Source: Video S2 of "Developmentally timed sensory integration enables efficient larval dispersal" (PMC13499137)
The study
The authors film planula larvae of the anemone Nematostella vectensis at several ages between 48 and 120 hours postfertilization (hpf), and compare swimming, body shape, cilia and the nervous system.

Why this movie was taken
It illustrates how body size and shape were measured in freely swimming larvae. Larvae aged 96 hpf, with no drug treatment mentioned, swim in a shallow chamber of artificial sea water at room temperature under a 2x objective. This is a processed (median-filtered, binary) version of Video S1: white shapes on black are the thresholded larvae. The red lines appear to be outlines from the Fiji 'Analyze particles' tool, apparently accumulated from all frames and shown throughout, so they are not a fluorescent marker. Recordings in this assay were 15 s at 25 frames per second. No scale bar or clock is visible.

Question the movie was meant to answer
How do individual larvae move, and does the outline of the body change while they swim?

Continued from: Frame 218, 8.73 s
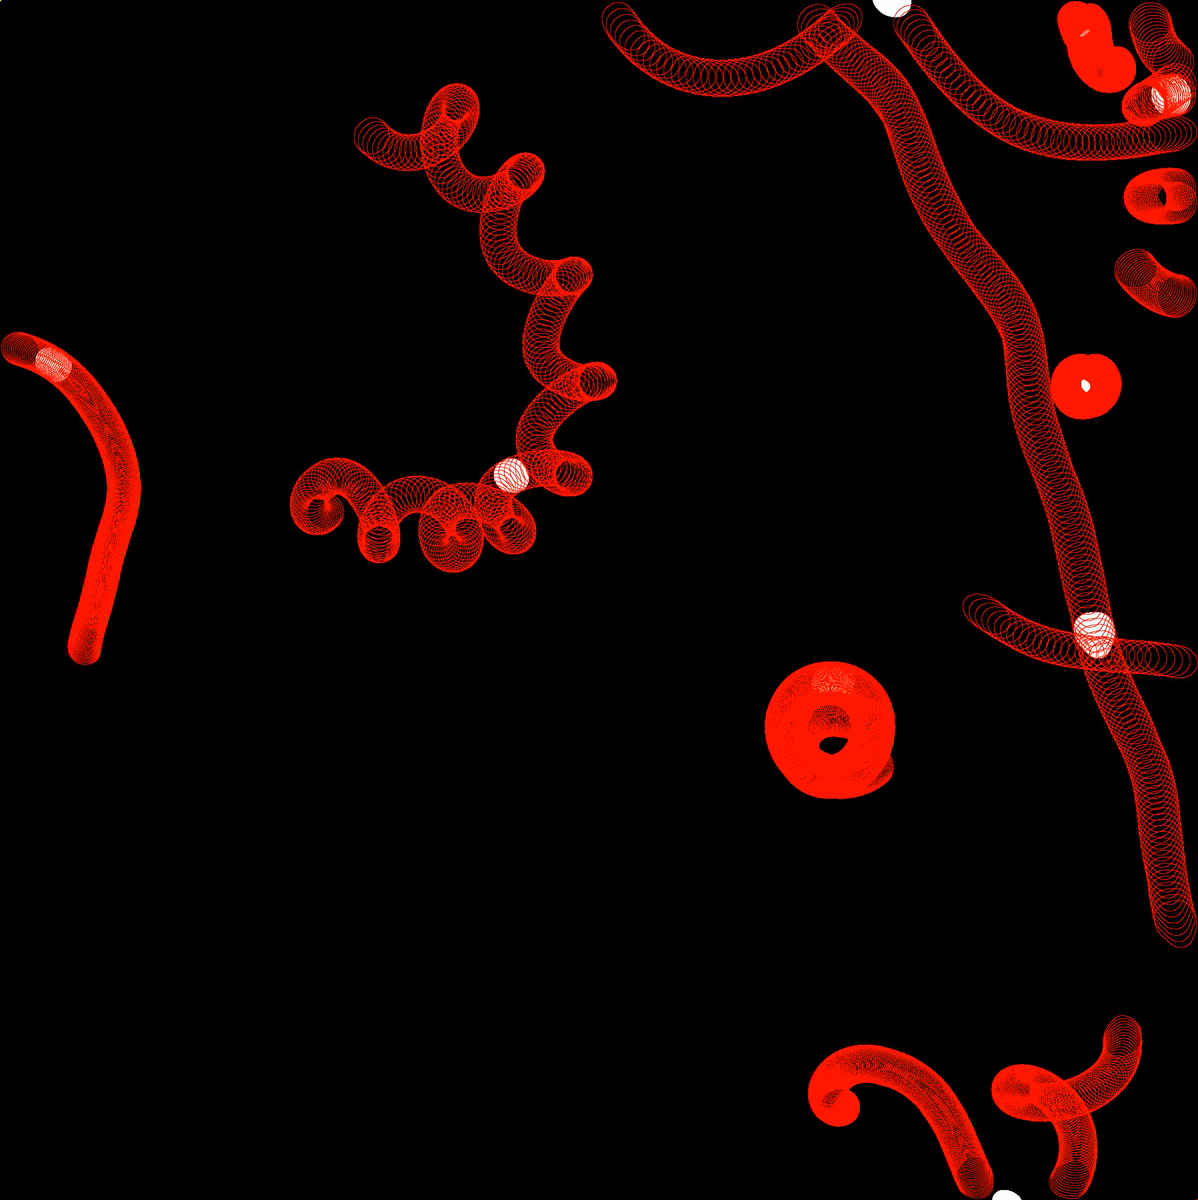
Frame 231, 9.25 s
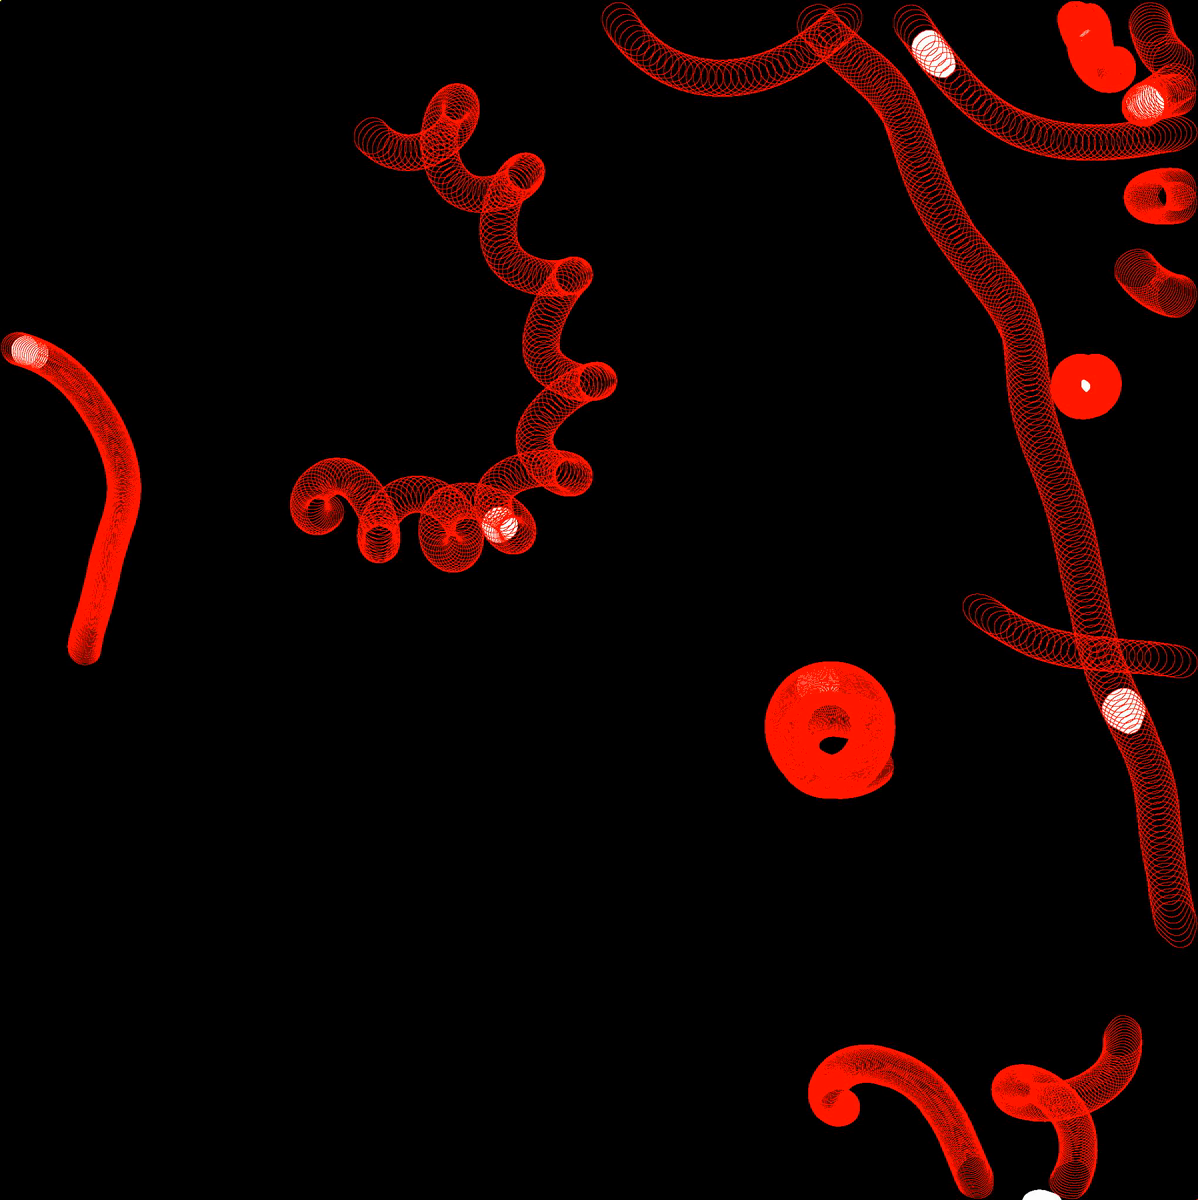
Two larvae are turning back at the borders of the field. The elongated one has skimmed along the upper border, partly visible throughout, and comes back in with its heading swung clockwise by more than 80°. It is again about 1.5 times longer than wide, so its earlier shortening has reversed, as tipping and then levelling would produce. Having reversed its bend, it seems to weave rather than hold one turning bias. The lower-right larva stays partly in view as it slides along the lower border, and has begun to turn back the opposite way to its earlier hook. Turning sense can therefore change within one animal, perhaps by rolling or by meeting a surface.

The looping swimmer moves smoothly toward its sixth apex as its heading swings by roughly 90°, without stalling yet. From apex to apex its overall course has also drifted steadily round. A helix whose axis slowly bends fits this, probably through a small persistent asymmetry in thrust or body form.

The far-left larva covers about 0.8 width in 0.52 s, holding the faster pace it adopted when it began to curve. The earlier entrant keeps its even pace, about two widths, without sustained shortening, and the near-stationary larva creeps slowly.

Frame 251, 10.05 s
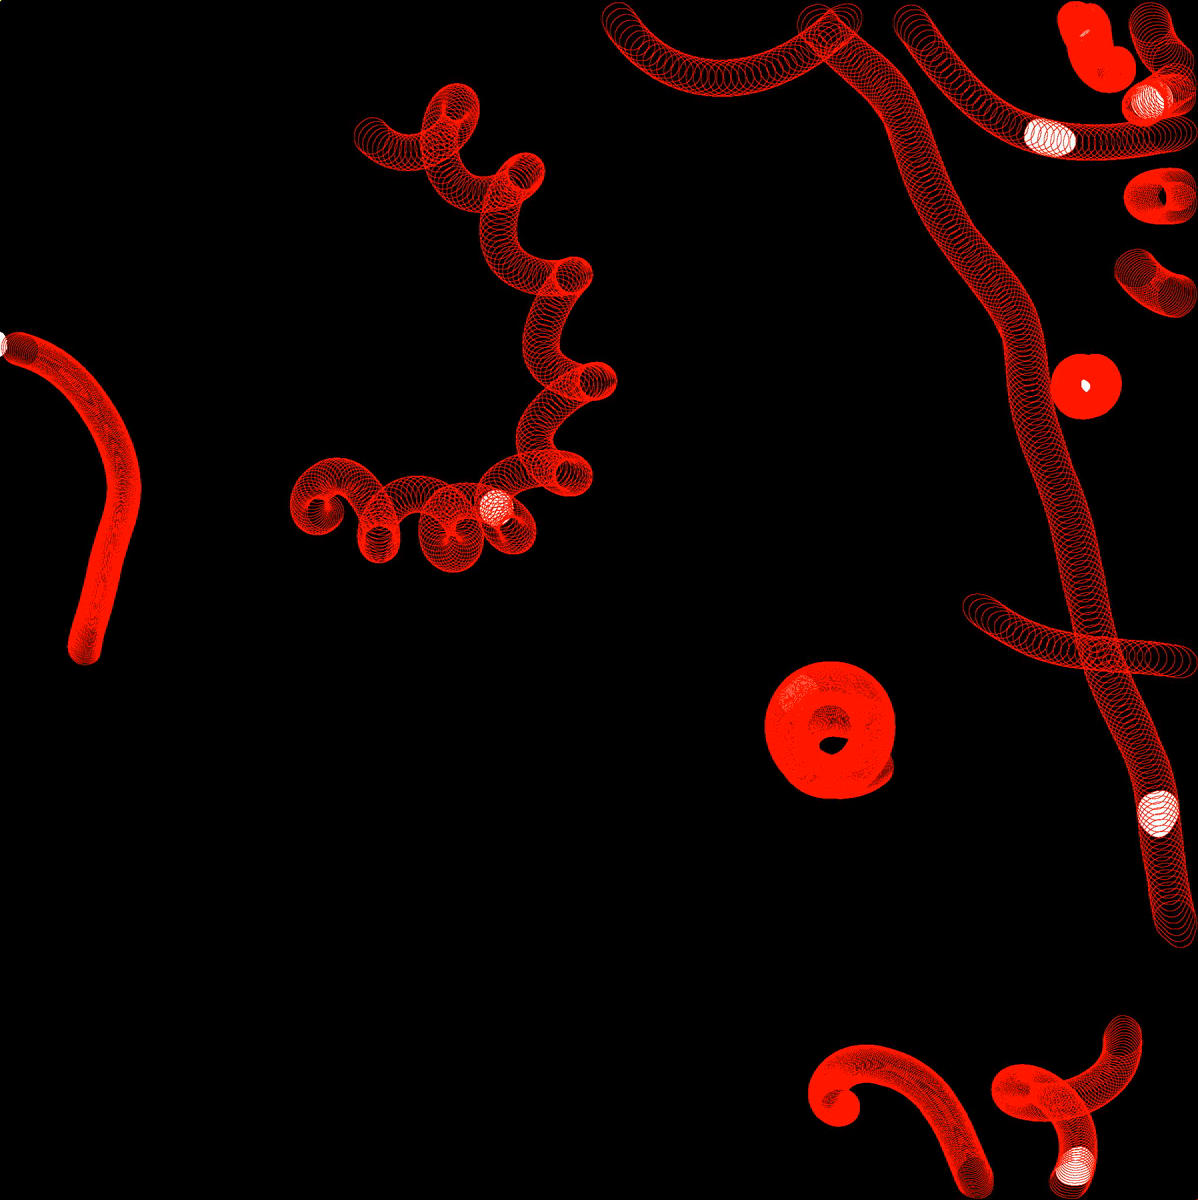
The looping swimmer rounds its sixth apex on a small open loop rather than hanging in place. Its heading turns fully around while it slows most near 9.6 s, to roughly a quarter of its between-turn pace, then accelerates out. The outline still swells and rounds as it slows. Slowest points remain about 1.5-1.7 s apart, so the rhythm holds while the path changes. Steady ciliary thrust along a helix whose axis is tilting would open the projected apex this way.

The elongated larva swings its heading by about 40°, its long axis following and its outline at its longest, about 1.5 times its width, while it swims near its top speed. It now bends in the same sense as on its first arc, supporting weaving by ciliary steering without visible body flexion. The earlier entrant also veers, slowing slightly as its outline shrinks by several per cent, perhaps as its uneven body rolls.

The lower-right larva comes back in from the lower border about 1.15 times longer than wide, as it was before. Having hooked one way earlier, it now turns the other way, so its steering is not locked to one side. The far-left larva keeps its faster pace as it exits, so its shrinkage is cropping.

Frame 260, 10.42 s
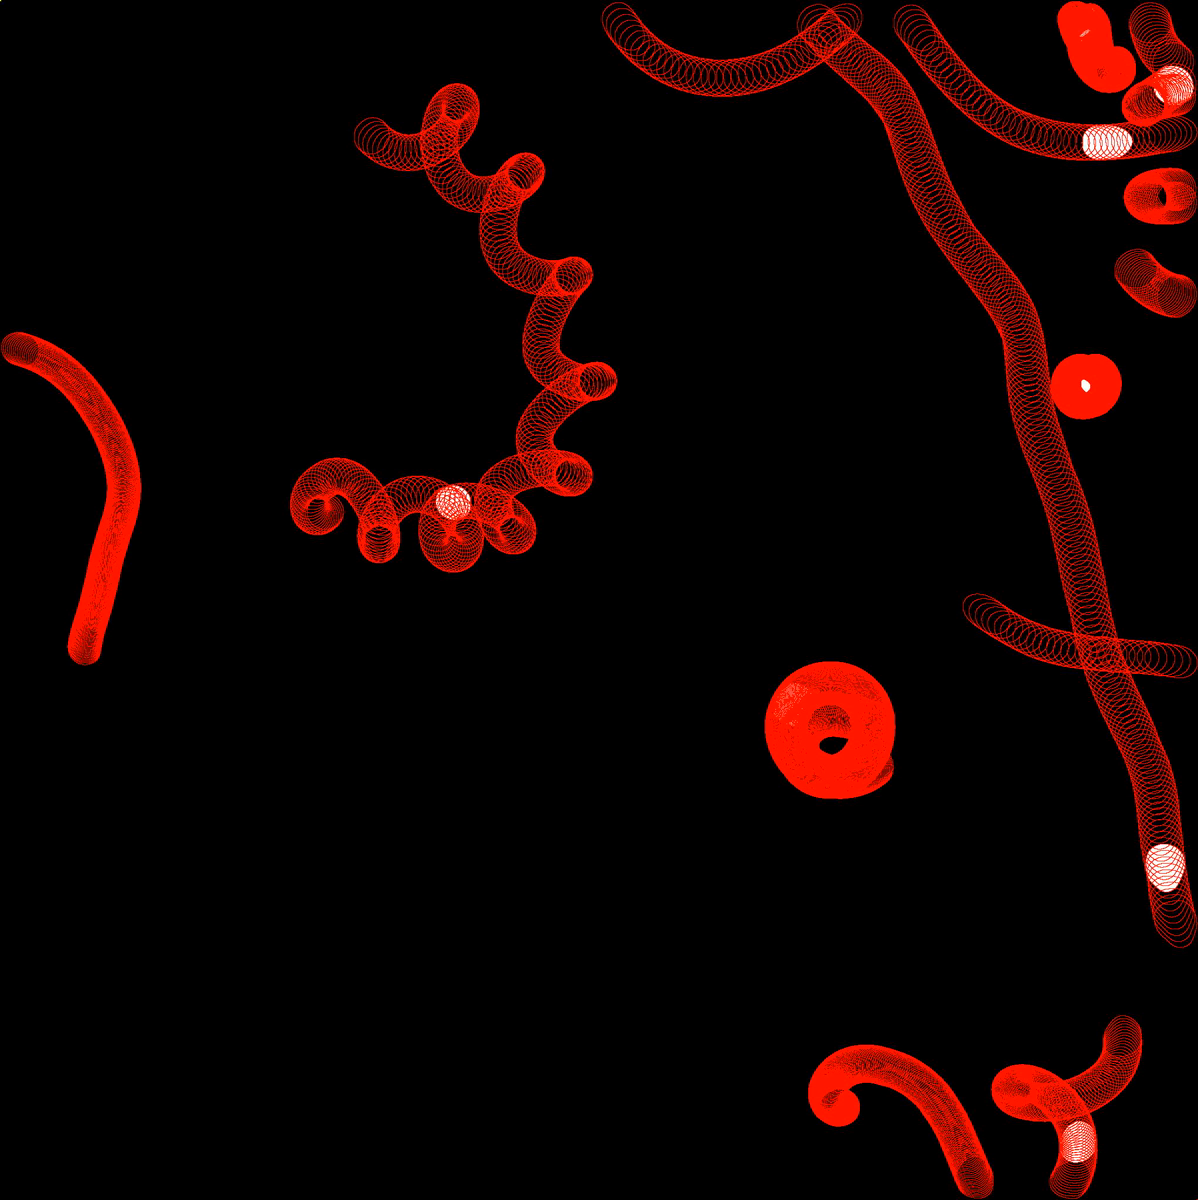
Elongation now brings no obvious speed advantage. The elongated larva and the earlier entrant advance by almost the same distance, because the elongated one is slowing. Its outline shortens by several per cent while its width stays constant. A muscular contraction at constant body volume should widen it, so tipping out of the viewing plane is the better explanation, and it would also account for part of the slowing. Its heading swings by about 15-20° with its long axis following, so asymmetric ciliary thrust could still steer it without visible flexion. The entrant covers about 1.3 of its own widths, its tapered end in front and its body not shortening.

The larva that came back in from below glides about two thirds of a width and bends steadily. Now wholly in the field, it keeps a constant length and width, so nothing suggests stretching.

The looping swimmer crosses between apices at an even pace, about 1.2 widths, its heading rotating smoothly and its body again slightly shorter along the path than across it, as a continuing helix would predict. The circling larva creeps on, and the near-stationary one is slowing further. The far-left larva has left the field.

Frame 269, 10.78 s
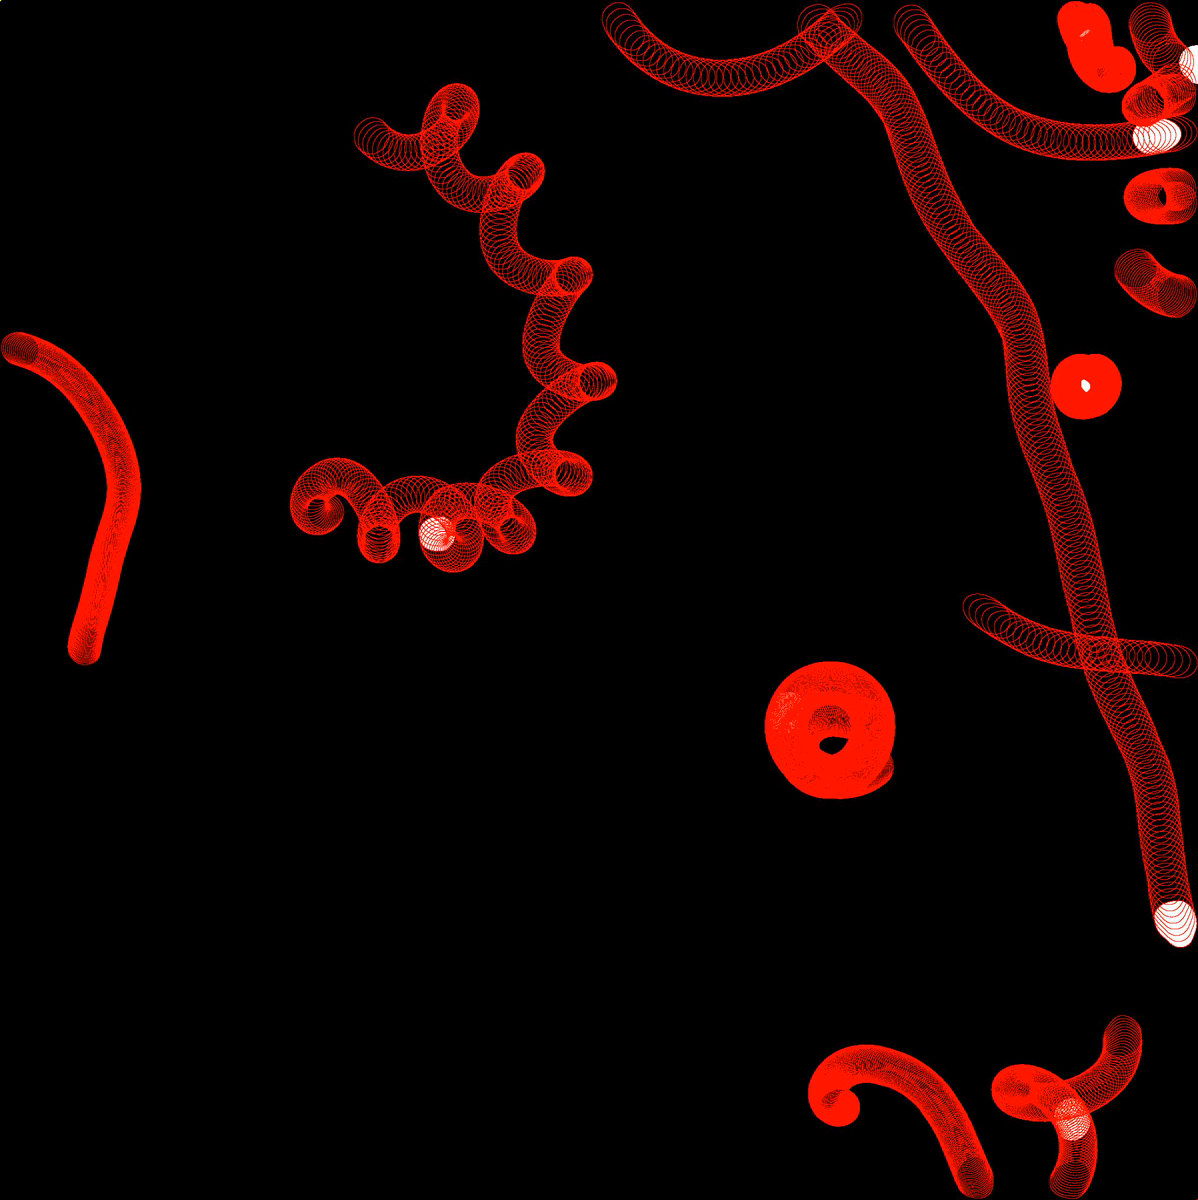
Several larvae are still turning under sustained thrust, and the one outline that clearly shortens does so in a way that tilt explains best. The elongated larva travels about one body length along a gentle curve, its long axis following its heading, but its length-to-width ratio falls to just under 1.4 and it keeps slowing. Its width does not increase, which favours tipping out of the viewing plane over contraction, although slowing beyond what tilt predicts would need weaker thrust as well.

The looping swimmer curves into its seventh apex on schedule, covering about one width while its heading swings by more than 45°. It is still moving and already rounding, so the turn again begins before any slow point.

The earlier entrant holds its pace, about 1.4 widths, as it veers toward the border. Its tapered end faces forward, so the asymmetric outline probably reflects body form or roll.

The larva from below advances about 0.6 width, bending slightly, with constant length and width. The near-stationary larva now creeps at under half its early pace, so its net propulsion is fading. The larva cut off in the upper corner is leaving, not contracting.

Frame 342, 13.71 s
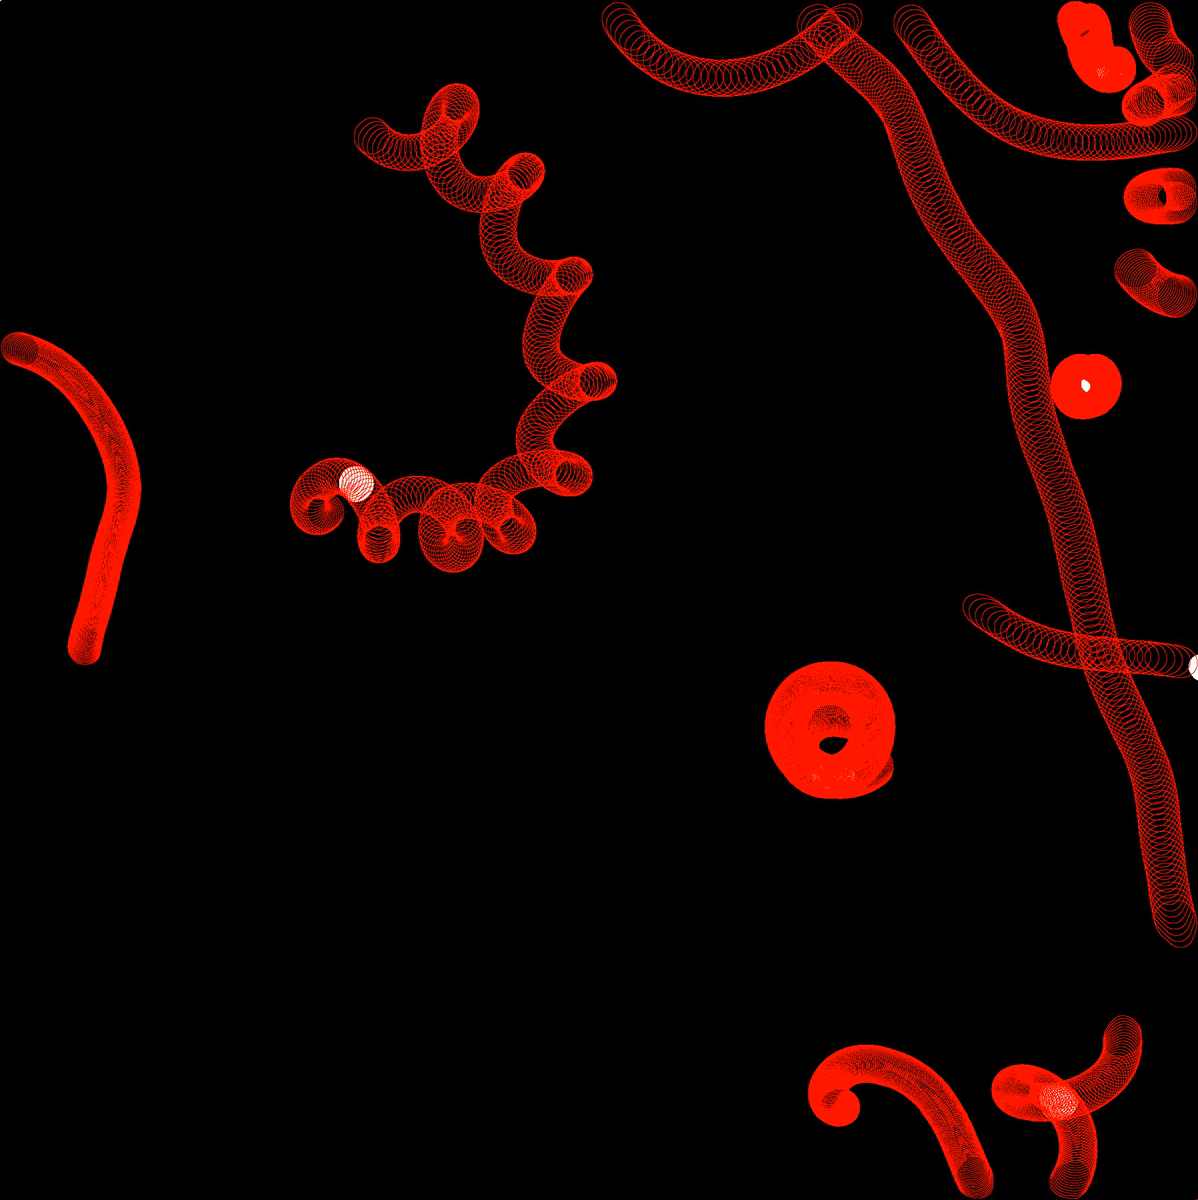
The larva from below makes a stall-and-reverse turn of its own, so this manoeuvre is not peculiar to the looping swimmer. It glides into a tight hook, slows until it barely travels from about 12.2 to 12.75 s, then doubles back at increasing speed. Its body outline changes with the turn: its length falls by about 9% between about 11.8 and 13.1 s and then begins to recover, while its width rises by about 4%. It is nearly circular as it leaves the stall. Slowing starts first, so shortening does not trigger the turn. Tilt toward the viewer explains slowing and shortening together, but the slight widening is also what a brief contraction would give. In coral planulae muscular contraction into a rounder form does accompany ciliary arrest after sudden dimming (PMC13245902).

The looping swimmer rounds its seventh apex on an open loop, then almost retraces its path at the eighth, near 12.9 s. The roughly 1.7 s rhythm survives both geometries, consistent with a helix whose axis shifts.

The circling larva creeps between a quarter and a third of a lap, and the near-stationary one has all but stopped creeping by about 12 s. The earlier entrant and the elongated larva have left the field; a larva of unclear identity is entering from the right.

